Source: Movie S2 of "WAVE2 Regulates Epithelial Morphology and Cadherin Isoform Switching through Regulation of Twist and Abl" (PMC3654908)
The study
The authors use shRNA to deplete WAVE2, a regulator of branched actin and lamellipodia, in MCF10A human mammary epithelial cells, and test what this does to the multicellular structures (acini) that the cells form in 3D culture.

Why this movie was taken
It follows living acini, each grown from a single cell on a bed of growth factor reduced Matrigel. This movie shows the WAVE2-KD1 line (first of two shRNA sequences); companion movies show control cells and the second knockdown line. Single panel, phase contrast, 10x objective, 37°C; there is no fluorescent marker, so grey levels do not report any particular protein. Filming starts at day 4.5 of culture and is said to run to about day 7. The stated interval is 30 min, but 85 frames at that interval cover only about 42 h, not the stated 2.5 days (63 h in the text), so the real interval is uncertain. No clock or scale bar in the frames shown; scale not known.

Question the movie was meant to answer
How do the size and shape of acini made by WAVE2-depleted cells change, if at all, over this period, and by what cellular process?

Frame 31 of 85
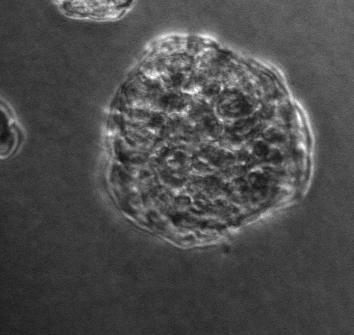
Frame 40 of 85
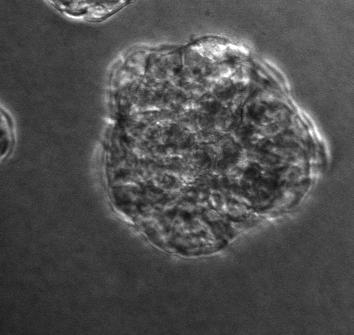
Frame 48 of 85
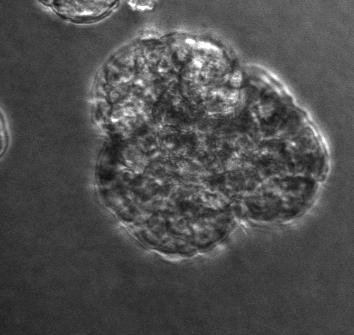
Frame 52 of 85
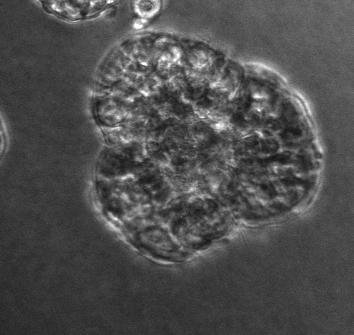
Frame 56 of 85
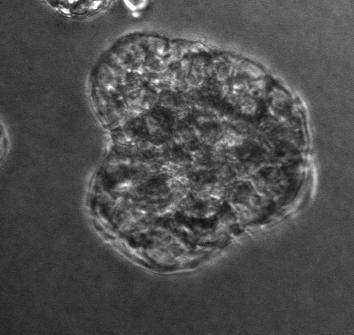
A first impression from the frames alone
The deepest cleft forms at a site that was already slightly indented about 15 frames before overt lobing, and it stays there. Frames: a shallow dip or overlap in the border opposite the flank is already visible around frames 31-37, while the acinus is still nearly round. A dark focus sits there at frames 48-49 and a true cleft follows. It narrows (frame 80) and reopens (83-85) but never closes or moves far, although interior texture changes from frame to frame and other folds vanish within one or two frames. Knowledge: in branching epithelia, clefts can be stabilised by local matrix deposition and weakened cell-cell adhesion. Inference: the site may be marked early by matrix, a tension cable or a clonal boundary, so lobing would not be random buckling. Alternatively, the lobes simply grow out around a slow point.

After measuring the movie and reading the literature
Early dent does not clearly mark later cleft
In one ball of WAVE2-depleted breast cells, a shallow dent largely flattens and a lasting cleft then opens nearby about eight frames later, but dents around the rest of the border match later clefts no better than chance, so there is no good evidence that the dent fixes where the cleft forms.

First, the limits: this is one acinus with two deep clefts, and the tests that would show a marked site (matrix, adhesion or myosin imaging, ablation, many acini) cannot be run on unlabelled phase contrast.

The first reader proposed that the deepest cleft, on the left border, opens where a dent sat some 15 frames earlier and never moved. Half of this stands. In frames 34-38 the left border carries a real dent, with the lower rim overlapping the upper, 0.14-0.20 of the equivalent radius at about 165 degrees. From frame 44-45 a cleft is present near 180 degrees and it never closes.

The link between them is not supported. In frames 39-43 the dent weakens to the level of ordinary wobbles and the border becomes straight or stepped. The cleft then opens about 15 degrees lower. Of five early dips in frames 31-38, three lie within 20 degrees of a late dip, where chance gives 2.3 (p 0.31); the other two segmentations give 3 of 7 and 3 of 5, also at chance. Whole-profile correlation for frames 31-37 is 0.13-0.47 (p 0.06-0.40), while established clefts in frames 53-60 give 0.68-0.76. A steadier, older dip at 300 degrees ends shallow. Nor is the left cleft uniquely deep.

Some results lean the other way. In two of three segmentations both deep clefts had an early dip within 20 degrees (p about 0.2). Frames 26-30 correlate borderline with the late profile (p 0.04-0.07). Small folds in frames 40-44 allow faint continuity. In the other knockdown, two windows favour prediction (p 0.019, 0.006) and one does not, but a clear notch there is erased by frame 34-36 and the acinus is clipped. Control acini make dents and lose them.

How the cleft deepens is mixed. At opening, frames 43-47, the border moves inward about 7-8 pixels while the upper lobe moves out. The floor then stays nearly still to frame 61 and afterwards moves outward, less than the lobes: overall 20 pixels against 27 and 44. So later depth is mainly lobe outgrowth, but opening involves real indentation of unknown cause. Proliferation is the paper's explanation for lobes; divisions are not visible here.

Figure 2 prints frames of this movie and no opened figure follows a cleft in time. Clefts that regress or progress are known in salivary gland, growth-driven folding too, and mammary buds flatten before clefting. A real dent, a real cleft, and no good evidence that one fixes the other: low interest.

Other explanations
1. Site marked early (frames 31-38) by matrix, tension or weak adhesion. For: same left sector, folds in frames 40-44, 2 of 2 deep clefts with a nearby early dip in 2 of 3 segmentations, inward movement at opening. Against: weakening in 39-43, 15 deg offset, no test of frames 31-38 beyond chance, the 300 deg dip stays shallow, KD2 notch erased. Decisive test (matrix, E-cadherin, myosin imaging or ablation in many acini) cannot be run here. About 20%.
2. Overlap or focus: the dip of frames 35-38 is partly one lobe's rim over another in projection. For: double translucent rim, single-plane phase contrast. Against: outline itself indented. Cannot be tested without z-stacks. About 10% as the full account of the early dip.
3. Rotation carrying the dip to the late site. Against: in 28 sampled frame pairs the ring-texture peak is within 2 deg of zero in 27 (one at 4.5 deg); a 15 deg positive control is recovered; a stationary optical component is not excluded. About 3%.
4. Clonal boundary: each acinus comes from one cell, so mosaicism is unlikely; sister sectors are untestable. About 2%.

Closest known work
Nearest: PMC3836695 (opened), salivary cleft model in which initiation, stabilisation and progression are separate and 'failed' clefts regress to the border. Same: shallow indentations may regress or progress. Differs: embryonic salivary gland, not MCF10A acini.
PMC5954160 (opened): differential peripheral growth clefts salivary buds by buckling-folding. Same: unequal growth and inward folding. Differs: organ, calcium-channel mechanism.
PMC10112963 (opened): mouse mammary buds flatten, then cleft; cells are apparently not pre-specified as cleft cells. Same: flattening before clefting. Differs: elongating end buds, TGF-beta.
PMC3654908 (opened): source; lobes by selective division, no cleft analysis.
PMC11961693 (abstract only): weakened cell-matrix adhesion and basal folding in fly wing disc; a lead.
Left as new: only a description of dent fading and cleft opening in one WAVE2-KD1 MCF10A acinus.

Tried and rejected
My first reading, that the cleft deepens by outgrowth alone with no inward movement, was rejected: the border moves inward at opening, frames 43-47. Hull-depth kymograph was contaminated late by the neighbour, so replaced. B12 cuts into the rim in some frames; its single-frame spikes were not used, and it is the segmentation least favourable to the original claim. Rotation not found. Time not converted to hours: interval uncertain. One acinus with two deep clefts gives little power; many windows were tested without multiple-test correction.

